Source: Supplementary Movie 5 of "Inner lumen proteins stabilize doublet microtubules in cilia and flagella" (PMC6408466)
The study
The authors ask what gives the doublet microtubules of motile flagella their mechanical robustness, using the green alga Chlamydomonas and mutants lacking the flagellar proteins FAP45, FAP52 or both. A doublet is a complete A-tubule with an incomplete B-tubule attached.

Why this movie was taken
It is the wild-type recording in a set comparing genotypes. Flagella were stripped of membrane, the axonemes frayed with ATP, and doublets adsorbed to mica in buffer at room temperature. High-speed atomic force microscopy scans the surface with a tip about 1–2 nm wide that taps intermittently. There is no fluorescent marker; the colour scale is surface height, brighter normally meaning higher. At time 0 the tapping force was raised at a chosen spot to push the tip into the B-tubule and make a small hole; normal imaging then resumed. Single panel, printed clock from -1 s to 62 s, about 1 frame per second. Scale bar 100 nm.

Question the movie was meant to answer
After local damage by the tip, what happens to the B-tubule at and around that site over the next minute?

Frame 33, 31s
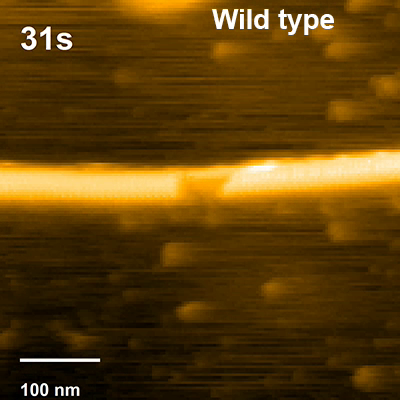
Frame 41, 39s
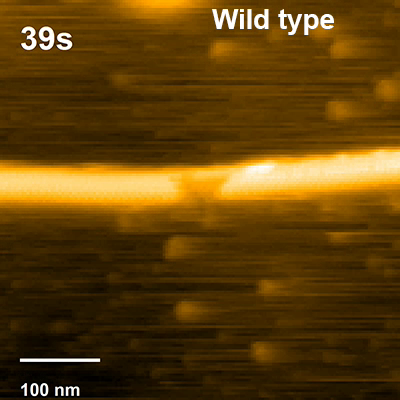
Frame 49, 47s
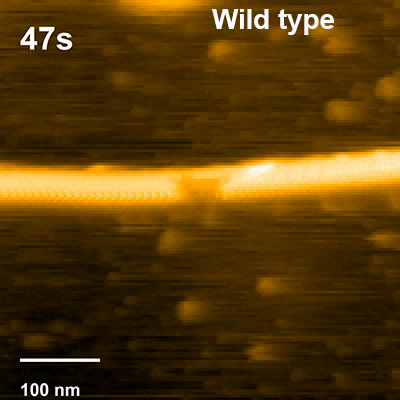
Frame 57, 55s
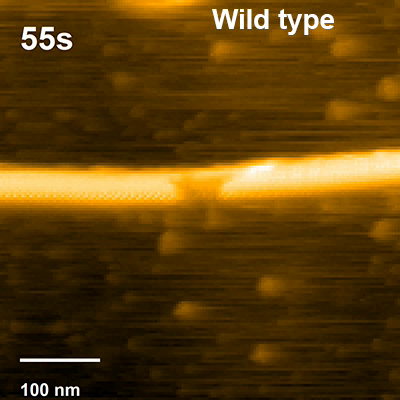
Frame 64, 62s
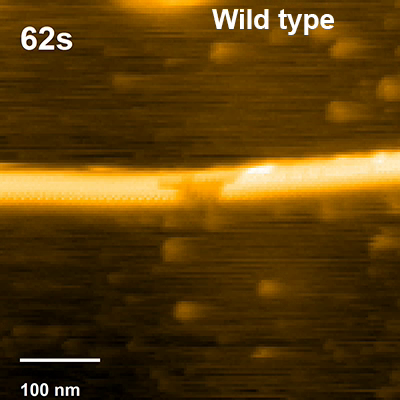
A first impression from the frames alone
A narrow slot runs lengthwise into the far arm late on, while rows nearer the flank stay in place. Seen: after about 20 s with no clear net growth, the indentation first seen at 35-36 s extends by roughly 12-15 nm at 56-57 s and stays open to 62 s. The wall between slot and flank keeps projecting with its dots. No matching slot appears in the lump-side arm. Inference: loss follows one weak line rather than the whole broken edge. That line could be where the B-tubule wall meets the A-tubule, a row with patchy lumenal protein, or a crack left by the push. If it is a junction, B-tubule wall can stay ordered for a short length without that attachment. The one-sidedness may reflect lattice polarity.

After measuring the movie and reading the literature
A damaged tubule wall recedes row by row
In one recording, nearly a minute after a tip punched a hole in the B-tubule of an algal flagellum, part of the wall's width fell back by roughly 11–18 nm within a few seconds while the neighbouring part stayed put, as expected if wall strips are lost unevenly.

What cannot be tested comes first. There is one wild-type doublet, no raw height, no polarity mark and no second scan force. Cause and protofilament identity are therefore open.

The B-tubule wall is made of parallel protofilaments. The question is whether, long after the hole had nearly stopped growing, some were lost lengthwise while neighbours stayed. In this one event they appear to have been. In the arm away from the lump, the edge beside the bridging strip stepped back slightly at frames 37–39, held until frame 57, then retreated 14–18 nm by the scale bar between frames 57 and 60 and stayed open, while rows nearer the flank moved 0.6–2.6 nm. A box in the slot fell from about 590 to 510 grey levels as intact wall changed little. The slot opened before a sub-line drift began, though that drift explains most of its later widening, and line noise rose slightly just afterward. If the dots are 8 nm dimers, lengths shrink by about a quarter.

The first reader inferred one weak line. The comparison is mixed. After straightening the doublets, strip-side rows lead in 5 of 8 arms, which favours a weak line; my earlier view that double-mutant edges are straight was wrong. But fap52 is reversed in both arms, and the only other clear slot, in fap45, is mid-wall and in the opposite image-side arm. The wild-type hole also began in the upper rows, which would favour them without any weak line. The authors used two orientations, so no junction can be assigned.

The best account is uneven loss at a stalled edge: some protofilaments shorten by a dimer or two while others hold. Scanning at about 120 pN may have helped. Sinking of the wall without loss is not excluded.

The paper calls the wild-type hole nearly static; its 60 s panel shows the indentation without comment, and its averaged curve creeps upward. It reports retained protofilaments in broken double-mutant B-tubules. The nearest other work saw remnants at B9–B10 on melted doublets: unequal loss is known, and inner-junction rows can be the strongest.

So the observation is real, small and single: a wild-type example of a familiar kind. Row-resolved tracking across the eleven wild-type recordings, sorted by orientation and scan force, would decide whether the position is fixed.

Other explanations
1. A fixed weak line at an A–B junction or lumenal protein. For: strip-side rows lead in 5 of 8 arms in 4 doublets; late far-arm edges run from 157 px (upper) to 181 px (flank) in wild type and from 157 to 178 px in fap45. Against: fap52 is reversed in both arms, the clear fap45 slot is mid-wall, and the wild-type hole was first made in the upper rows (frame 3), which alone favours an upper lead. Genotype and roll differ and polarity is unmarked, so neither shown nor excluded. About 0.15.

2. Tip-assisted removal. For: continued scanning at about 120 pN, tip-driven dissociation documented in HS-AFM, slightly noisier lines from frame 59. Against: noise was ordinary in frame 58 when the slot opened. A possible cause of the main explanation rather than an alternative; about 0.4 that it contributed.

3. Crack left by the push. The wall at x 160–168 kept full height to frame 57; a hidden crack cannot be seen. About 0.1.

4. Wall sinking without loss. The slot stays slightly above the floor; about 0.1.

5. Imaging artefact. Opening precedes the larger drift, flank rows stay, and smear would fill a slot. A tip change is not fully excluded. About 0.05.

6. One-sidedness from lattice polarity. Untestable: polarity unmarked; the clear fap45 slot is in the other image-side arm; the authors report no significant plus/minus difference.

Rivals 2 and 3 can overlap with the main explanation.

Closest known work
- PMC4067180 (opened), nearest: in melted sea urchin doublets, remnants corresponding to B9–B10 stay on the A-tubule through inner-junction proteins. Same: unequal loss across the B-tubule wall. Different: heat/Sarkosyl, static EM; the inner-junction rows survive.
- PMC6408466 (source, opened): same preparation; partial B-tubules in the double mutant and hole growth by HS-AFM, not row by row in wild type.
- PMC6994238 (opened): inner junction structure; proposes it shields B10 against depolymerization. No local damage.
- PMC5522458 (opened): HS-AFM of gliding singlets splitting into single protofilaments. Same method, different process.
- PMC7496922 (opened): HS-AFM tip disrupts streptavidin–biotin; a methodological warning.
- PMC12551952 (not opened; abstract opening): CFAP77 loss opens the B-tubule at the outer junction.

Left as new: a time-resolved example of uneven late retreat in one wild-type doublet.

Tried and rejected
- Widening toward the flank in frames 61–63: mostly sub-line drift.
- Drift as cause of the slot: opening precedes it.
- Matching lump-side slot: none; marginal 6–7 nm shift of top rows.
- Dimer-sized steps (about 6–8 px, then 11–12 px, against 7.8 px): not claimed; pixel pitch 2 px, uncertain scale.
- "Double-mutant edges are straight" (my earlier reading): withdrawn. After straightening, upper rows lead there too, though a brightness gradient along that doublet weakens the thresholds.
- First edge fits in fap45 and fap52 had missing values; repeated on straightened doublets, still incomplete in the outermost rows.
- A force glitch at the event: none clear; noise rises slightly from frame 59.

